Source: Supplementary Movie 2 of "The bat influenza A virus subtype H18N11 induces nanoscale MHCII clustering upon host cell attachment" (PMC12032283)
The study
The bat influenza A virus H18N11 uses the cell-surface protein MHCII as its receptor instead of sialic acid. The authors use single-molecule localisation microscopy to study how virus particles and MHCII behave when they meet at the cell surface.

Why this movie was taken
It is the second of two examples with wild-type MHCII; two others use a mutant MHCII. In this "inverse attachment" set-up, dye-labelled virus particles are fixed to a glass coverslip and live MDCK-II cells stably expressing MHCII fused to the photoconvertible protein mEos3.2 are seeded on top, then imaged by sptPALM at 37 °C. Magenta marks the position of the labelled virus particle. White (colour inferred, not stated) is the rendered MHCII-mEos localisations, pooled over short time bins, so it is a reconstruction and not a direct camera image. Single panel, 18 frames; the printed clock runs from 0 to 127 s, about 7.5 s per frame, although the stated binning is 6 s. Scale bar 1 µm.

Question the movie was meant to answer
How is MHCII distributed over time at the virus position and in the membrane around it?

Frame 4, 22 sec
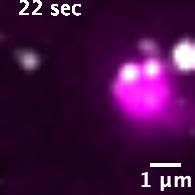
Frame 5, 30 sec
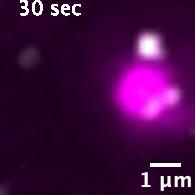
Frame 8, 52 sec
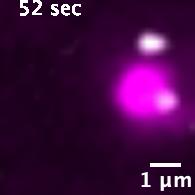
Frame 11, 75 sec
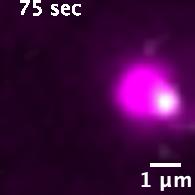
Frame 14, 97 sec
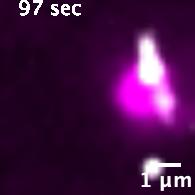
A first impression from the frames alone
The elongated MHCII region is foreshadowed along the same line about 60 s before it fills. Seen: at 22 s one of the two compact foci lies at the virus edge, with a faint spot farther out near the recurrent outer site. At 82 s a faint inner spot and an outer streak reappear at nearly these positions. At 90-105 s dense signal fills the line between them, and by 112 s only its outer part remains. Inference: successive MHCII molecules may be sampling one lasting linear structure, such as a membrane fold, a cortical corral, or a tubular MHCII compartment close to the membrane. On this reading the region is not a new cluster growing toward the virus, and at least one of the 22 s foci belongs to that structure. The notes treat the foci and the later streak separately.

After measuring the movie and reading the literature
Bright receptor streak's earlier "preview" may be chance
In one movie, two earlier receptor spots fall where a bright streak later appears beside a bat influenza virus particle, but only the outer end is a repeatedly used spot, the inner end is dark for most of the intervening minute, and the match is not clearly better than chance.

The question is whether a bright MHCII streak reaching the virus edge at 90-105 s was outlined about a minute earlier, as if receptors kept lighting up one standing structure. The tests that would decide it (single tracks along the axis, a membrane or actin marker, drift of the cell) cannot be run on this rendered file, and the case is one virus and one streak.

The spots are real. At 22 s one of two compact foci and a faint outer spot lie within 1.3 px (42 nm) of the streak's mean axis; at 82 s an inner spot and outer streak lie within 2.5 px. The two pairs share an angle of 7-8°. At 112 s only the outer part remains.

The foreshadowing is weak. The inner segment is essentially dark from 30 to 75 s and strongly lit early in 1 of 9 bins; 82 s is simply the bin before filling. The streak tilts from 9° to -2° within 15 s, leaving the 22 s focus about 150 nm off. Spots are drawn 0.5-0.7 µm wide, far coarser than the data's stated 44-66 nm. Rotating the inner segment round the virus matches the 22 s signal in 11% of orientations, and 28% for pooled early bins. Other tests favour the reader more: focus rotation 4%, or about 1% with six foci, translation 3%. But the pattern was picked after viewing, and 11 of 14 early foci near this virus are relit at least seven bins later, so another hit is ordinary.

What stands is a recurrent outer MHCII spot about 1.5 µm from the virus centre. Fixed from frame 4 or 5 alone, it is lit in 7 of 11 later frames, each above 95% of rotations. A lower-right spot is lit in 11 of 11, but passes rotation in only 3-7. Such relighting is scarce elsewhere: 0 of 5, 3 of 9 and 0 of 3 early foci in the other movies. None of those three shows a standing track.

The paper already reports 'recurrent appearance of MHCII clusters' and prints and plots this movie in Fig. S4k, m, with no mention of a line. Recurrent hotspots are known for syntaxin1a, transient EGFR clusters for influenza.

My reading (about 60%, inferred) is separate hotspots plus one bridging burst, perhaps broadened by diffusion of about 0.9 µm per bin (my calculation from D). A fold, corral or tubule stays possible (about 20%), since sparse sampling can leave a real structure dark and folds can mimic clusters. The cause is untested. The legend's bins and duration disagree, so even the 60 s interval is uncertain.

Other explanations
1) One lasting linear structure (fold, corral, tubule) sampled sparsely: about 20%. For: near-collinear pairs at 22 and 82 s, recurrent outer site, high relighting rate near this virus (11 of 14). Against: inner end lit early in 1 of 9 bins, tilt changes, 0 of 3 other movies. No marker exists to test it; darkness under sparse sampling does not exclude it. Topography can mimic clusters (PMC11217499). 
2) Diffusing or confined MHCII smeared by binning: about 15% as sole cause. With D = 0.032 µm²/s, sqrt(4Dt) over 6 s is about 0.9 µm (my calculation), near streak length. Against: three consecutive saturated bins at nearly one place. 
3) Blinking or repeated detection plus display saturation: about 5%. mEos3.2 gives 6.5 detections per molecule but a median off-time of 3 frames, too short for the usual 60 s return; may inflate brightness. 
4) Cell drift: not testable, magenta is static. Lateral drift correction is described for fixed-cell PALM; for live tracking, ensemble drift was subtracted from tracks. Whether the rendered movies were corrected is not stated.

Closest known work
Nearest: PMC12032283 (source; opened) already states recurrent MHCII clusters and exchange in this movie. Left as new: only the specific fixed outer spot and the possible common axis, neither established beyond one virus. 
PMC12032206 (opened): EGFR-mEos3.2 over immobilised influenza virus; transient clusters with exchange, dynamic actin response. Different receptor; no line in passages read. 
PMC10250379 (opened): recurrent clustering hotspots of syntaxin1a by sptPALM; same kind as the outer spot, different protein, track statistics. 
PMC11217499 (opened): membrane topography mimics clustering in live SMLM; no virus or MHCII. 
PMC7536177 (opened): mEos3.2 blinking gives apparent clusters. 
PMC3989578 (opened): review of MHCII diffusion and organisation. 
PMC5500227 (abstract only): transient confinement by actin fences. PMC8353527 (abstract only): recycling tubules with MHC class I.

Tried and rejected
Drift from the magenta layer: static image. Counting elongated regions that contain earlier foci (main 5/5, wild-type 1 4/4, mutant 1 3/4): non-discriminating, since large regions trivially contain foci. First outer-site control used a position picked from the whole movie, so it was partly circular; replaced by the held-out test, which upheld it with somewhat weaker P from frame 1. Whole-field recurrence by lag: main exceeds its rotation maximum at lag 10 (0.374 vs 0.289); wild-type 1 has none at lag 8-10; mutant 1 is at its null by lag 6; mutant 2 too sparse. 82 s as foreshadowing: rejected, it is the onset. First script failed on import. Raw localisations (Zenodo) not reachable.

